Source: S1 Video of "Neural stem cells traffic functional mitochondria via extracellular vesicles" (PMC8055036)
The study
The authors collect extracellular vesicles (EVs) released by cultured mouse neural stem cells (NSCs), examine their mitochondrial content, and test what the EVs do when given to other cells, including inflammatory macrophages (Mφ).

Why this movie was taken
It is part of following the fate of EV material inside macrophages. Mouse bone marrow-derived macrophages were stained with MitoTracker Green FM (green, the macrophage's own mitochondria, labelled "MΦ Mito Network"), stimulated with LPS (50 ng/ml), and 1 h later given EVs from NSCs expressing MitoDsRed, a red protein targeted to the mitochondrial matrix (red, labelled "NSC Mito", arrow). Live spinning-disk imaging with a 60x objective was done at 6 h of incubation, at 0.15 frames per second, played at 8 frames per second. Single panel with overlaid lines labelled "x/y trace"; the caption says the movie also includes a 3D rendering. Printed clock: about 0:46 in the first usable frame and 4:17 in the last. Scale bar 5 µm.

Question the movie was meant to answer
Where is the red signal relative to the green network, and how do the two behave over time?

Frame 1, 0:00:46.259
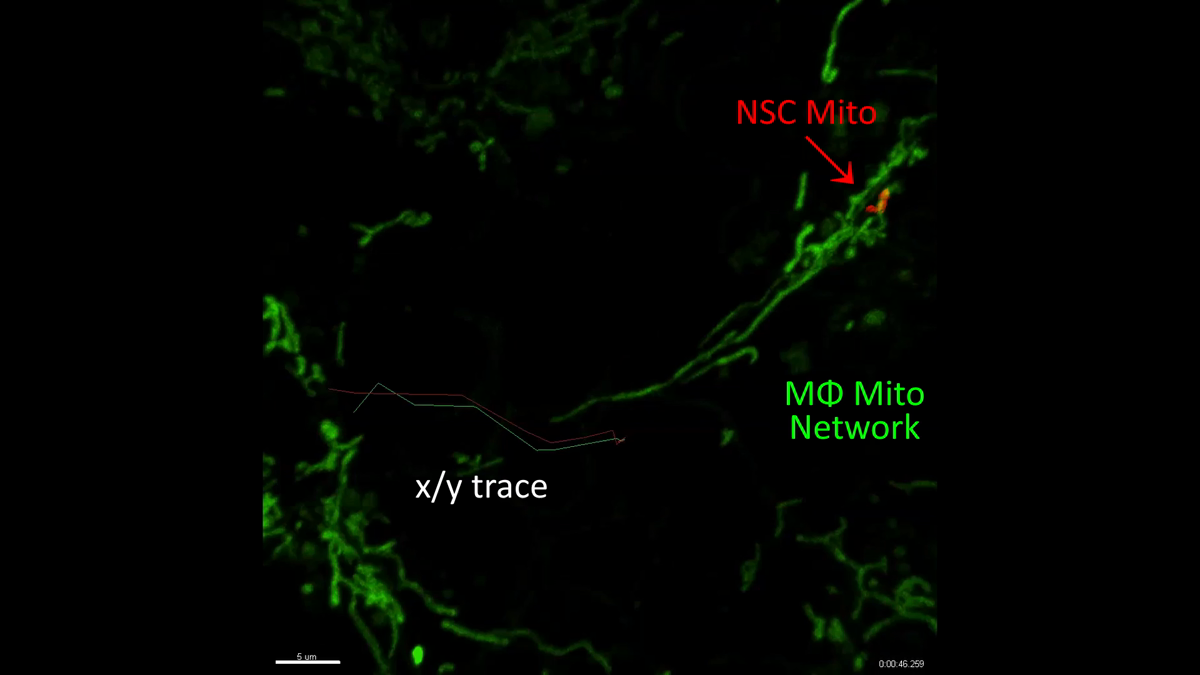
These macrophages are handling mitochondrial matrix protein made by another cell. MitoTracker Green marks the macrophage's own mitochondria; MitoDsRed marks material that neural stem cells packed into EVs. Mitochondria normally travel on microtubules, fuse and divide. LPS, in other work, pushes macrophages toward glycolysis and mitochondrial ROS production. The experiment asks whether EV cargo, after about 6 h, stays in a separate compartment such as an endosome or lysosome, or associates with the host network and moves with it.

At present the host mitochondria remain largely tubular despite LPS. Several lie in a parallel bundle tens of micrometres long, probably along microtubules in an extended cell process, while others are branched or short and rounded. Cell borders are unlabelled, so which mitochondria share a cell is uncertain. A single bent MitoDsRed body, roughly 2 µm long, sits against this bundle. Its shape suits a small mitochondrion or fragment, though a cluster of EVs could look similar. Part of it also carries MitoTracker signal, whereas one end is nearly pure MitoDsRed. That shows close apposition or partial overlap, but not fusion: optical resolution cannot separate touching membranes, and the dye might also enter the foreign body. Shared movement would strengthen the case for a physical link.

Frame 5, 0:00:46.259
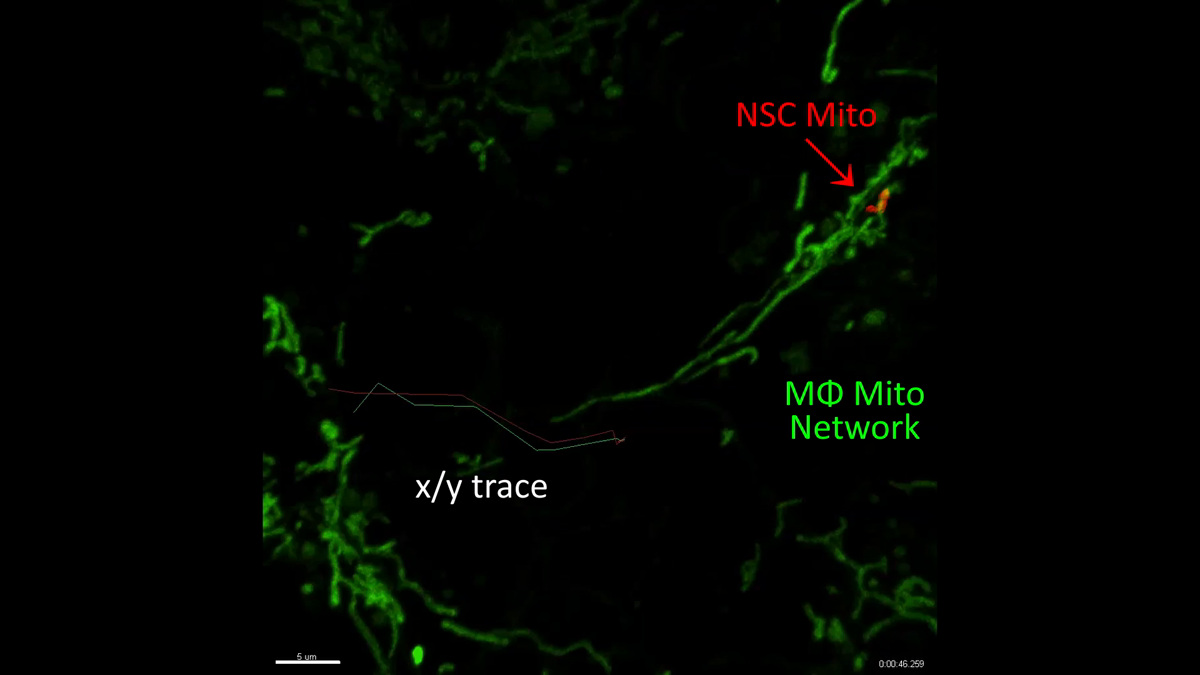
The macrophage shows no biological change here, because the clock stays at 0:00:46.259 and the same moment is being held. The MitoDsRed body keeps its bent shape, its place against the host mitochondrial bundle and its partial MitoTracker overlap, but this stillness is not evidence that it is tethered, docked or stalled on microtubules. It likewise says nothing about whether the host mitochondria are fusing, dividing or moving.

The co-movement test is therefore still open. The two overlaid traces, which run almost parallel, presumably summarise tracked positions of the NSC material and a macrophage mitochondrion, but their scale and timing are not given and no such movement has been seen yet. Even matching paths could have two explanations: physical attachment or fusion, or separate organelles, such as an EV-containing endosome and a mitochondrion, carried along the same microtubules or displaced by the same cell movement.

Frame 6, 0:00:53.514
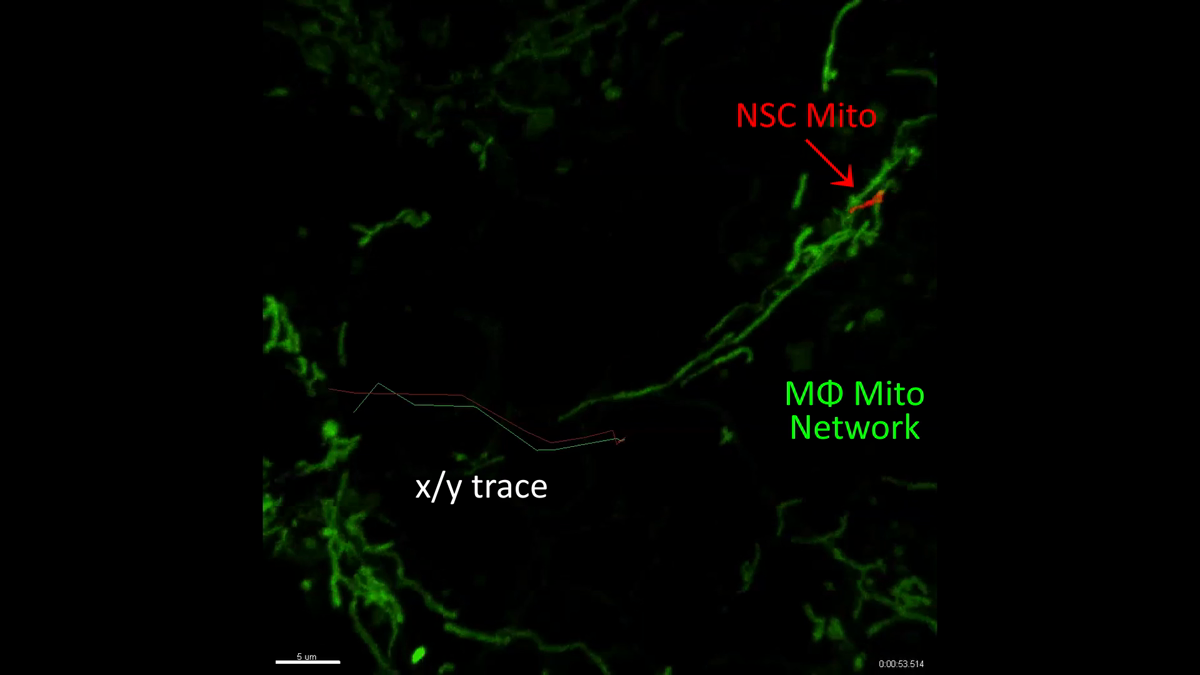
The NSC-derived body is being actively reshaped inside the host network. In about 7 s it goes from bent to a straighter, tapered rod roughly 3 µm long: the end beside the looping host mitochondrion stays nearly in place, while the other reaches about 1.3 µm, to the edge of the main bundle. An average of just under 0.2 µm/s suits motor-driven pulling, so a microtubule motor probably draws out one end while the other is held or lags. A loose cluster of EVs is now less likely, but a tubular endosome could stretch like this too.

MitoTracker overlap has left the middle of the body. It remains at the held end beside the looping mitochondrion and now also appears at the advancing tip, which was nearly pure MitoDsRed before it reached the bundle. The overlap therefore goes where host mitochondria lie over or under the body, which argues against dye or matrix shared through fusion, although movement between channel exposures could also alter it. Several host mitochondrial tips shift only about 0.5 µm, largely in the opposite direction, so co-movement is still not shown.

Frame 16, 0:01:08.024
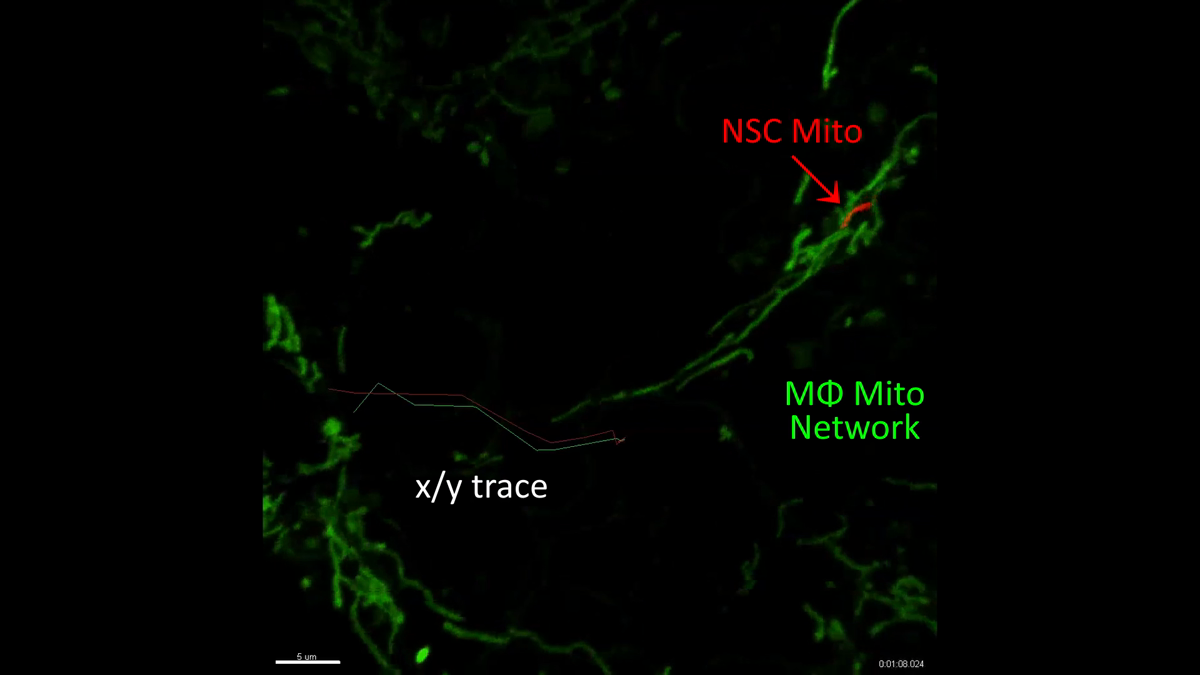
The NSC-derived body is now travelling as a whole, since the end that seemed held has let go. Both ends advance about 1.4 µm toward the long stretch of the host bundle in 14.5 s, most of it in the second half, and length stays near 3 µm. The hold was therefore temporary. The front end bends into line with the bundle, as expected if motors are steering the body onto the microtubules that probably run there; being pushed by neighbouring organelles could also contribute.

The body slides past its nearest host mitochondria, which shift much less, so it is not firmly coupled to them. One long host mitochondrion extends its far tip roughly 0.5 µm the same way, which fits a shared track but is weak evidence. MitoTracker overlap has moved to the front half, which now lies against the bundle, while most of the rear half, which carried it before, has become nearly pure MitoDsRed. The dye signal does not travel with the body, giving no sign of matrix mixing. A separate mitochondrion or a tubular endosome both remain possible.

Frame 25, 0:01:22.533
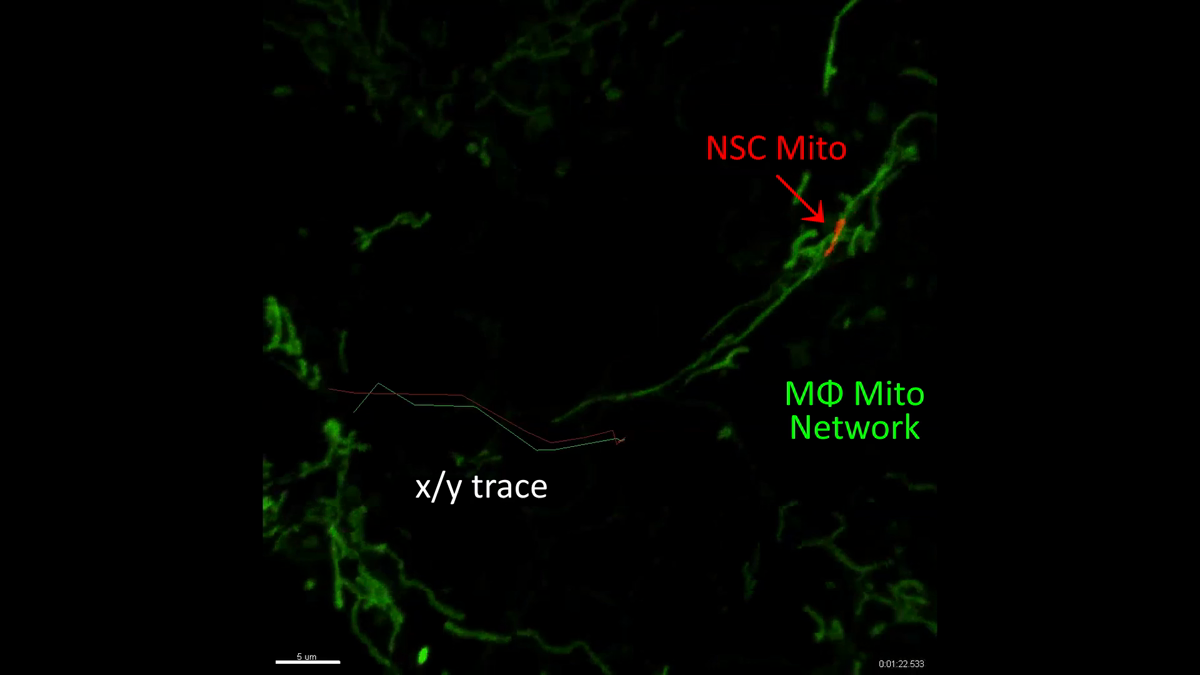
The NSC-derived body continues toward the long stretch of the host bundle and is now lined up along it. Both ends advance about 2.5 µm in 14.5 s while length rises slightly, to about 3.2 µm. Most of this comes in the first half, at roughly 0.25 µm/s, then it slows to about 0.1 µm/s. The bend straightens as the rear swings in behind the front. Such uneven, directed progress suits motors on microtubules, with slowing perhaps caused by crowding where host mitochondria converge.

MitoTracker overlap spreads along the whole body as it enters the bundle, including the rear that was nearly free of it. Overlap that shifts with position points to host mitochondria lying over or under it rather than retained dye or shared matrix, and MitoDsRed shows no clear spread into the network. The far tip of the bundle stays put, while a neighbouring host mitochondrion curls and a thin branch creeps about 0.5 µm the same way. The body therefore still moves largely independently, probably on shared tracks; its identity remains unresolved.

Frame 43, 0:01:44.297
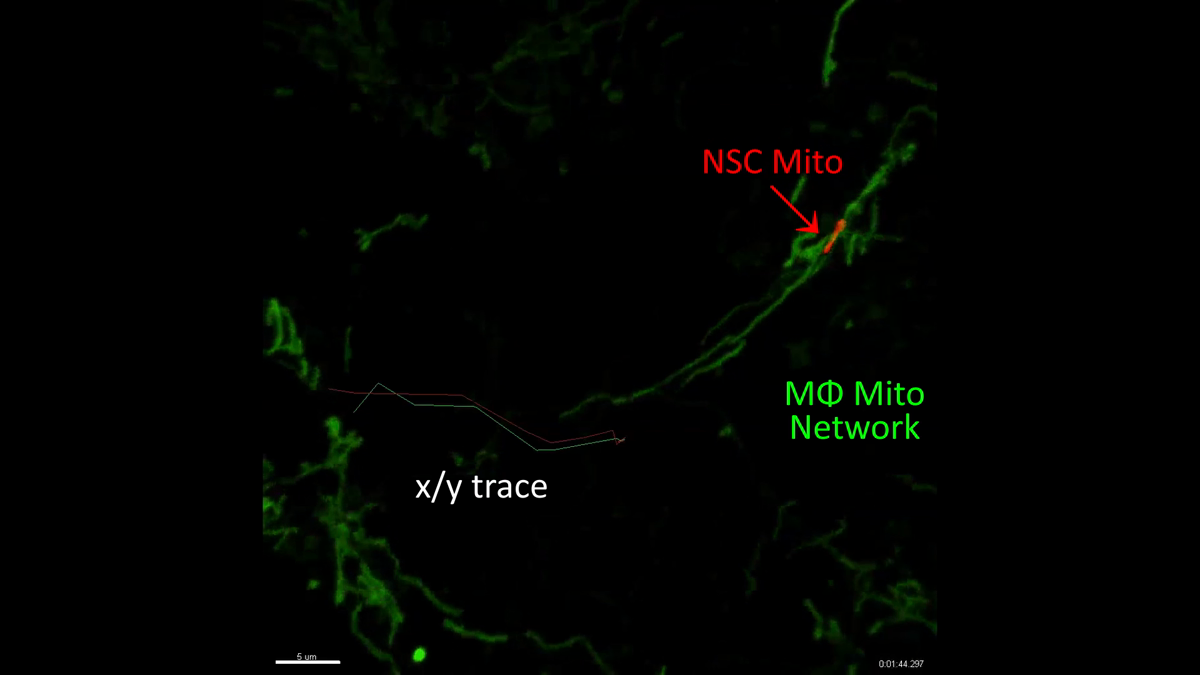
The NSC-derived body has paused where the host mitochondria converge. After advancing about 2.5 µm in the previous 14.5 s, it makes almost no net progress in nearly 22 s. It also relaxes slightly, from about 3.2 to 3 µm, as its front draws back a little and its rear end thickens, which suggests that pulling tension has dropped. Opposing motors in balance, crowding, or a temporary tether to host mitochondria could each cause this pause.

The macrophage's network keeps remodelling around it. A thin host tubule extends roughly 2 µm sideways beside the body, a short mitochondrion farther along straightens against the bundle, and the bundle's far tip draws back about 0.6 µm. The body follows none of these movements, so they do not support firm coupling. Partial MitoTracker overlap persists through the pause, which fits sustained close apposition, but MitoDsRed stays confined, so matrix mixing remains unsupported.

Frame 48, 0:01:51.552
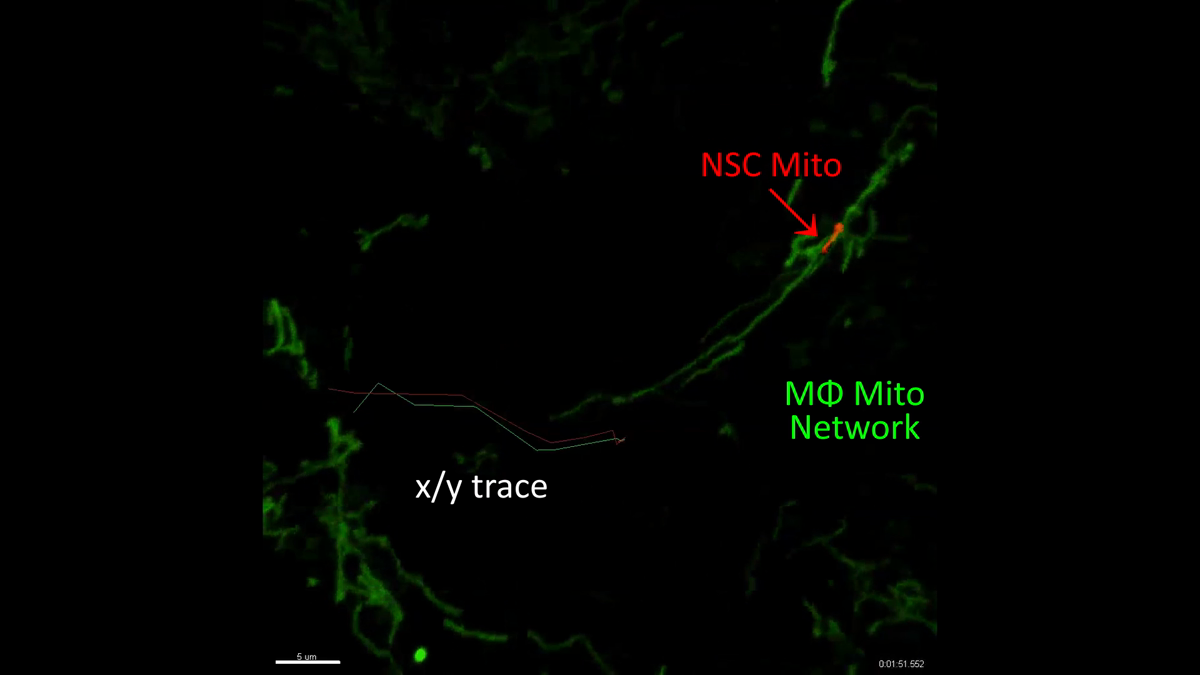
The NSC-derived body stays paused at the convergence of host mitochondria but keeps compacting. Over this 7.3 s step its rear closes up by about 0.4 µm while its front advances only 0.1–0.2 µm, so it shortens from roughly 3 to 2.6–2.7 µm. The rear is now a rounded knob behind a thinner front. This could be elastic recoil as motor tension falls, or a still-pulled rear running up against a held front; tilting out of the focal plane would also shorten it. Either a mitochondrion or a tubular endosome could deform this way.

The macrophage's own mitochondria remain more mobile than the body: the short one alongside bows into an arc, and the far tip of the bundle re-extends about 0.7 µm, regaining what it had lost. That tip moves in the body's earlier travel direction, yet the body barely follows, which again favours independent movement on shared tracks. MitoTracker overlap persists, strongest from the middle toward the knob, but MitoDsRed does not spread into the network.

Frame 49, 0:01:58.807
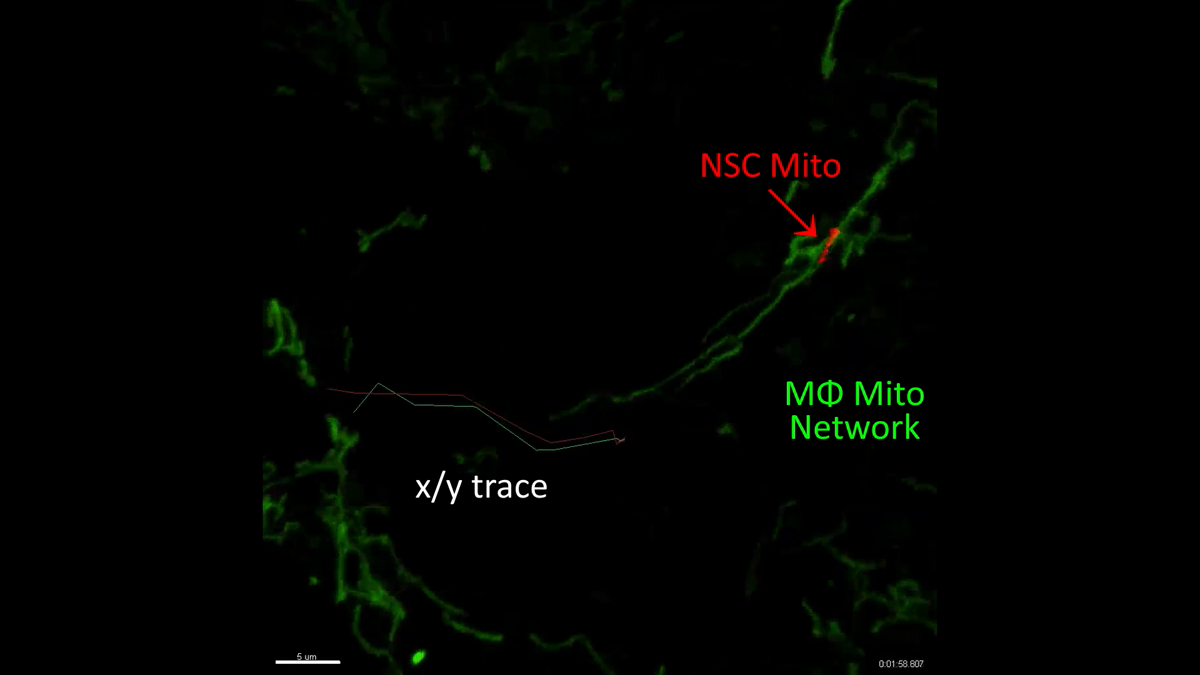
The NSC-derived body is moving again after its pause, and it stretches as it goes. Its front advances about 0.8 µm along the host bundle in 7.3 s (roughly 0.1 µm/s), while the rear follows by about 0.5 µm, so length recovers from about 2.7 to 3 µm. A leading end outpacing the rear suggests that motors are again pulling from the front. The quick reversal of compaction fits elastic recoil and re-stretching of a deformable organelle, mitochondrion or tubular endosome, although tilting back into the focal plane could contribute.

The leading end is now nearly pure MitoDsRed, with MitoTracker overlap left mainly toward the middle and rear. That again favours overlap with neighbouring host mitochondria over a shared matrix. The macrophage's bundle shows no matching advance: its far tip stays put along the travel direction, and the arched mitochondrion beside it opens out. The body therefore still moves independently of its neighbours.

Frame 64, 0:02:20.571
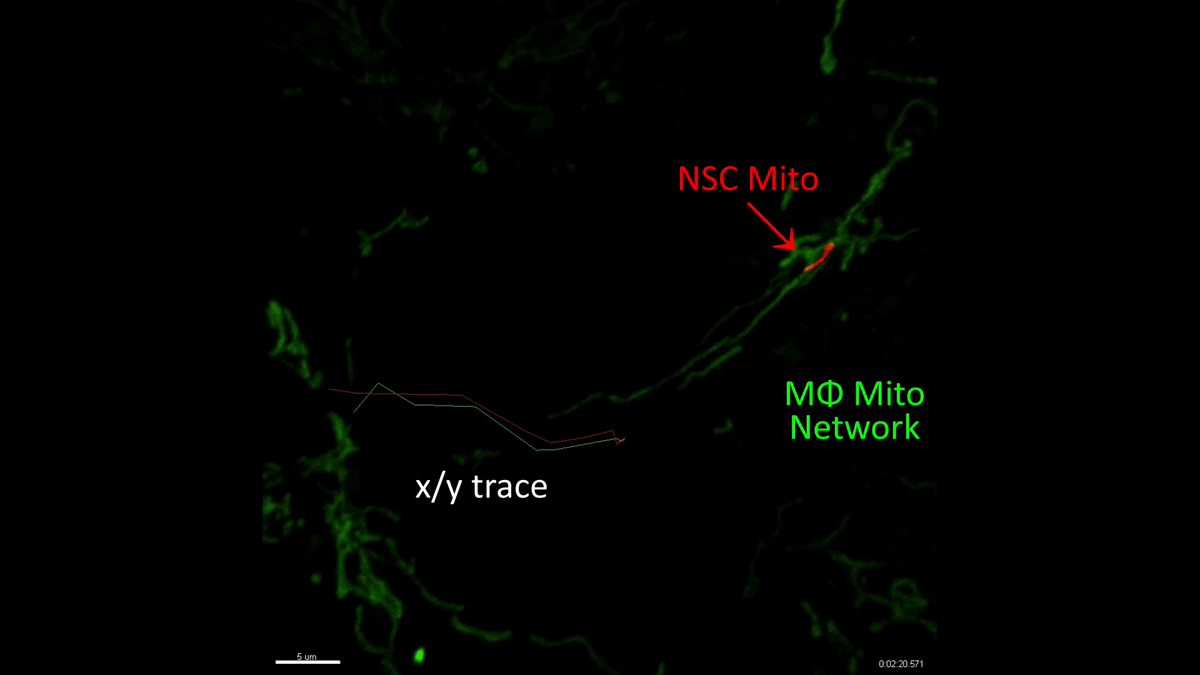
The NSC-derived body advances again in a single short run, consistent with stop-and-go motor transport. It barely moves until 2:06, both ends then go roughly 0.9–1 µm by 2:13 (about 0.13 µm/s), and it slows sharply by 2:20. Front and rear travel almost equally and length stays near 3.1 µm, so the body now moves as a unit rather than being stretched from the front. It also swings and curves until its front lies nearly parallel to the host bundle, as expected if it is turning onto the bundle's microtubules, although the convergence of mitochondria could also steer it mechanically.

MitoTracker overlap returns at the front, the end that was almost pure MitoDsRed, while the middle is now reddest. This shifting pattern again fits apposition better than a shared matrix. The arched mitochondrion alongside rearranges and shifts perhaps 0.3 µm the same way, so weak tethering or drag is possible. However, the bundle's far tip draws back briefly and returns, with no net advance, and a side tubule extends slightly the opposite way, so network-wide co-movement is absent.

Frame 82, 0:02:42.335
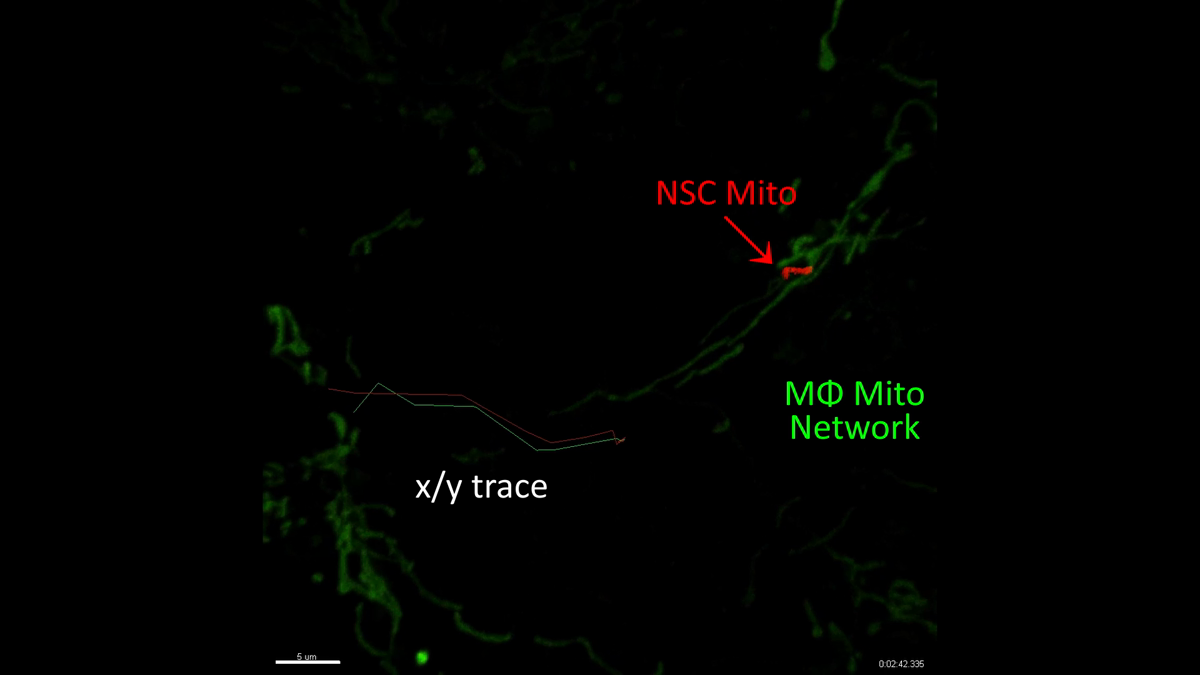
The NSC-derived body makes another run, but now shifts off the line of the main host bundle. By 2:27 its front has moved about 1.7 µm (roughly 0.24 µm/s) at a steep angle to the bundle, under the curled host mitochondrion and toward a thinner macrophage mitochondrion beside the bundle, and the rear follows by about 1.6 µm. By 2:35 the front has bent into a sharp hook while the rear closes in by another 1 µm, cutting end-to-end length from about 3.1 to 2.4 µm; it then pauses until 2:42. It probably switched to a crossing or neighbouring track about 1 µm to the side instead of staying on the bundle's line. The hook suggests a held front compressed by the advancing rear, or a front turning onto that new track.

The bundle's far tip barely moves, while the adjacent host mitochondrion curls and side branches rearrange, so they do not travel with the body. MitoTracker overlap is again slight, mainly at the rear, and MitoDsRed stays confined, favouring a separate, flexible organelle over matrix mixing.

